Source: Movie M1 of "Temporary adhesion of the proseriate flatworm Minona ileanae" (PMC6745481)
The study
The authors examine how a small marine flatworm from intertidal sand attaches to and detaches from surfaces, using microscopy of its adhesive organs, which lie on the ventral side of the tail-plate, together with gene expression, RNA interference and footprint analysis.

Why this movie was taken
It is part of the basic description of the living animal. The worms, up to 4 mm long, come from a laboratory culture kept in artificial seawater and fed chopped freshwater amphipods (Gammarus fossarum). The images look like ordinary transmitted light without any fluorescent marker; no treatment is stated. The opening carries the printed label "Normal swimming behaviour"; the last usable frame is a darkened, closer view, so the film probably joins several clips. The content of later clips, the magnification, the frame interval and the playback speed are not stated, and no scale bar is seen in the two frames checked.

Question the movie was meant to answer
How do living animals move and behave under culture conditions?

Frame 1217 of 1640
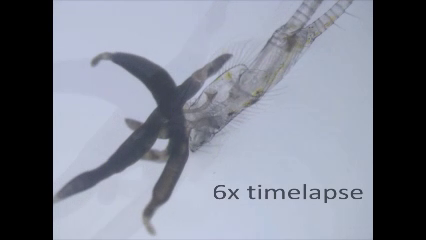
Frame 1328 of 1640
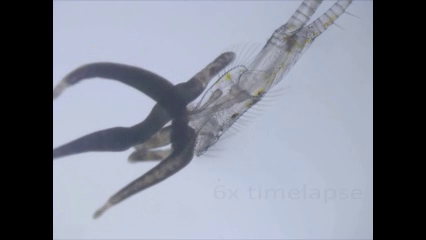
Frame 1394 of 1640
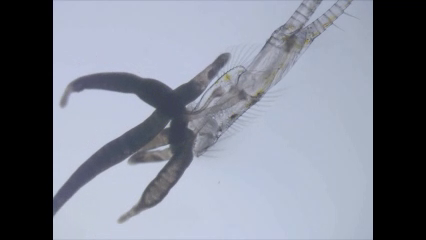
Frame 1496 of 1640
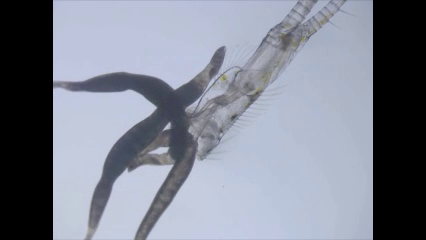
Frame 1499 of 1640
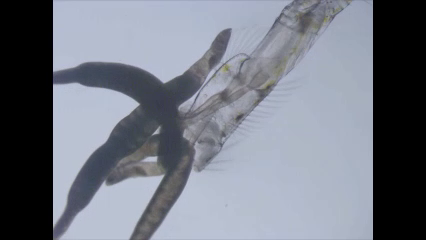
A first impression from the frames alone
A feeding tube passes an internal joint of the antenna and then works in the next segment. In the timelapse the longest tube lengthens stepwise to the joint and flares against it several times. A rounded tip then pokes through, and later the tip opens and closes wholly beyond the joint. The cuticle stays nearly still. The background does not mention feeding inside an appendage. If this is a pharynx, the worm can thread it through a narrow internal gap and reach tissue its body cannot. Identifying the tube as a pharynx is inference: it leads from where the pharynx region should lie, and its tip changes shape independently.

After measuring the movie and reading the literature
Flatworm's feeding tube reaches into next antenna segment
In one film of about three flatworms feeding at the cut end of a shrimp antenna, one of three visible feeding tubes lengthens stroke by stroke, goes through the first joint and keeps working inside the next segment.

What cannot be shown comes first. No tube can be followed into a named worm, because the bases lie hidden where the bodies meet. No tissue is seen moving along a tube. There is one antenna, one film and no second movie, so the event is n = 1.

Within that limit the first reader's observation holds. About three worms feed at the cut end of the antenna, and three slender tubes with mobile tips run into it. One of the three crosses the joint. In the 6x clip it creeps forward, reaches the first joint by about frame 1300 and flares against it to about 1345. A rounded bulge first appears beyond at 1351. From then to 1492, 13 of 13 consecutive strokes pass the joint line, counted by eye. In the first four gaps the tip withdraws behind the line, so this is gradual in-and-out passage, not one breakthrough. An automatic count just beyond the joint gives no strokes before 1345 and 10 after; six control windows give 0 or 1 (one of the six, the smaller window beyond the joint, is a repeat of the test and also gives 10, leaving five placed elsewhere plus background among them). In the closer clips tip and shaft lie beyond the joint, waisted between the cuticle folds, and cycle between rounded, square and flared.

Some measurements cut the other way. The antenna is not quite still: landmarks shift by up to 2.2 px, though the advance beyond the joint is about 10 px. Two control windows darken slowly, without strokes. Tip tracing failed early and in several late frames.

The tube is almost certainly a pharynx. It leaves the worms about where Figure 1a places that organ, tube and worm numbers agree, and the tip beats at about 70 frames per stroke in the earlier clip and 12 in the 6x clip, the ratio the label predicts. Torn muscle or nerve would not behave so. The gap is probably the ordinary opening between articles. That flaring loosened tissue there, or that food was taken beyond it, is untested.

The paper's text, all five figures and supplement do not mention this; the film's own label does show antenna feeding. The nearest paper opened, PMC11106565, already states that proseriates insert the pharynx into larger animals and that Promonotus wilsoni empties injured crustaceans this way. What remains new is small: this species, the joint passage, three tubes in one opening and the stroke timing. It is a real new case of a known kind, of modest interest.

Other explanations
(a) Antennal muscle, nerve or tendon pulled by the worms (about 0.03): against, it lengthens, withdraws and re-extends while its tip opens and closes; for, no base is traced to a worm.
(b) Tube above or below the antenna, overlapping the joint only in projection (about 0.05): against, strokes stop at the joint line for about 50 frames, then pass with a waist between the folds; for, there is no depth information.
(c) Tip only bulges an intact joint membrane (about 0.05): possible at 1351-1354; hard to fit with head and shaft beyond the folds flaring freely.
(d) Editing, drift, focus or playback artefact (under 0.02): no cut was seen inside the 6x clip; landmark drift up to 2.2 px is smaller than the advance; control boxes lack the rhythm.
(e) Copulatory organ (under 0.01): position and feeding context speak against it (inference).

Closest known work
Nearest: PMC11106565 (opened). Its review of older work says flatworms with a plicate pharynx, such as proseriates, can insert the pharynx into larger animals and extract contents and feed on dead organisms; that Promonotus wilsoni prefers injured crustaceans and uses its protrusible pharynx to extract internal organs and fluids (citing Watzin 1985); and that Pseudomonocelis ophiocephala takes amphipods (Murina 1981). Same: organ, act, kind of prey. Left as new: the species, passage across an appendage joint, three pharynges in one opening, and stroke timing, all from one event. The older originals were not available to check.
PMC4407785 (opened): Monocelis pharynx anatomy and regeneration only.
PMC12100763 (opened): rhabdocoel on Daphnia embryos; no appendage feeding in the passages read.
PMC4614845, PMC7007977 (not opened): land planarians.

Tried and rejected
Tip tracing before frame 1290 locked onto the joint edge and was not used. Period from the traced tip in the 6x clip was unstable (26.7 frames late, peak/median 4); the intensity period (12.1, peak/median 29) was used. The automatic stroke detector found 10 of the 13 strokes counted by eye. A 3-4 px distal shift in one large box shrank to 0.6 px at the fork, but other landmarks moved up to 2.2 px, so 'the cuticle stays still' is only approximate. The farther distal box showed a slow trend, not strokes. Synchrony between tubes and transport in the lumen were not measured.

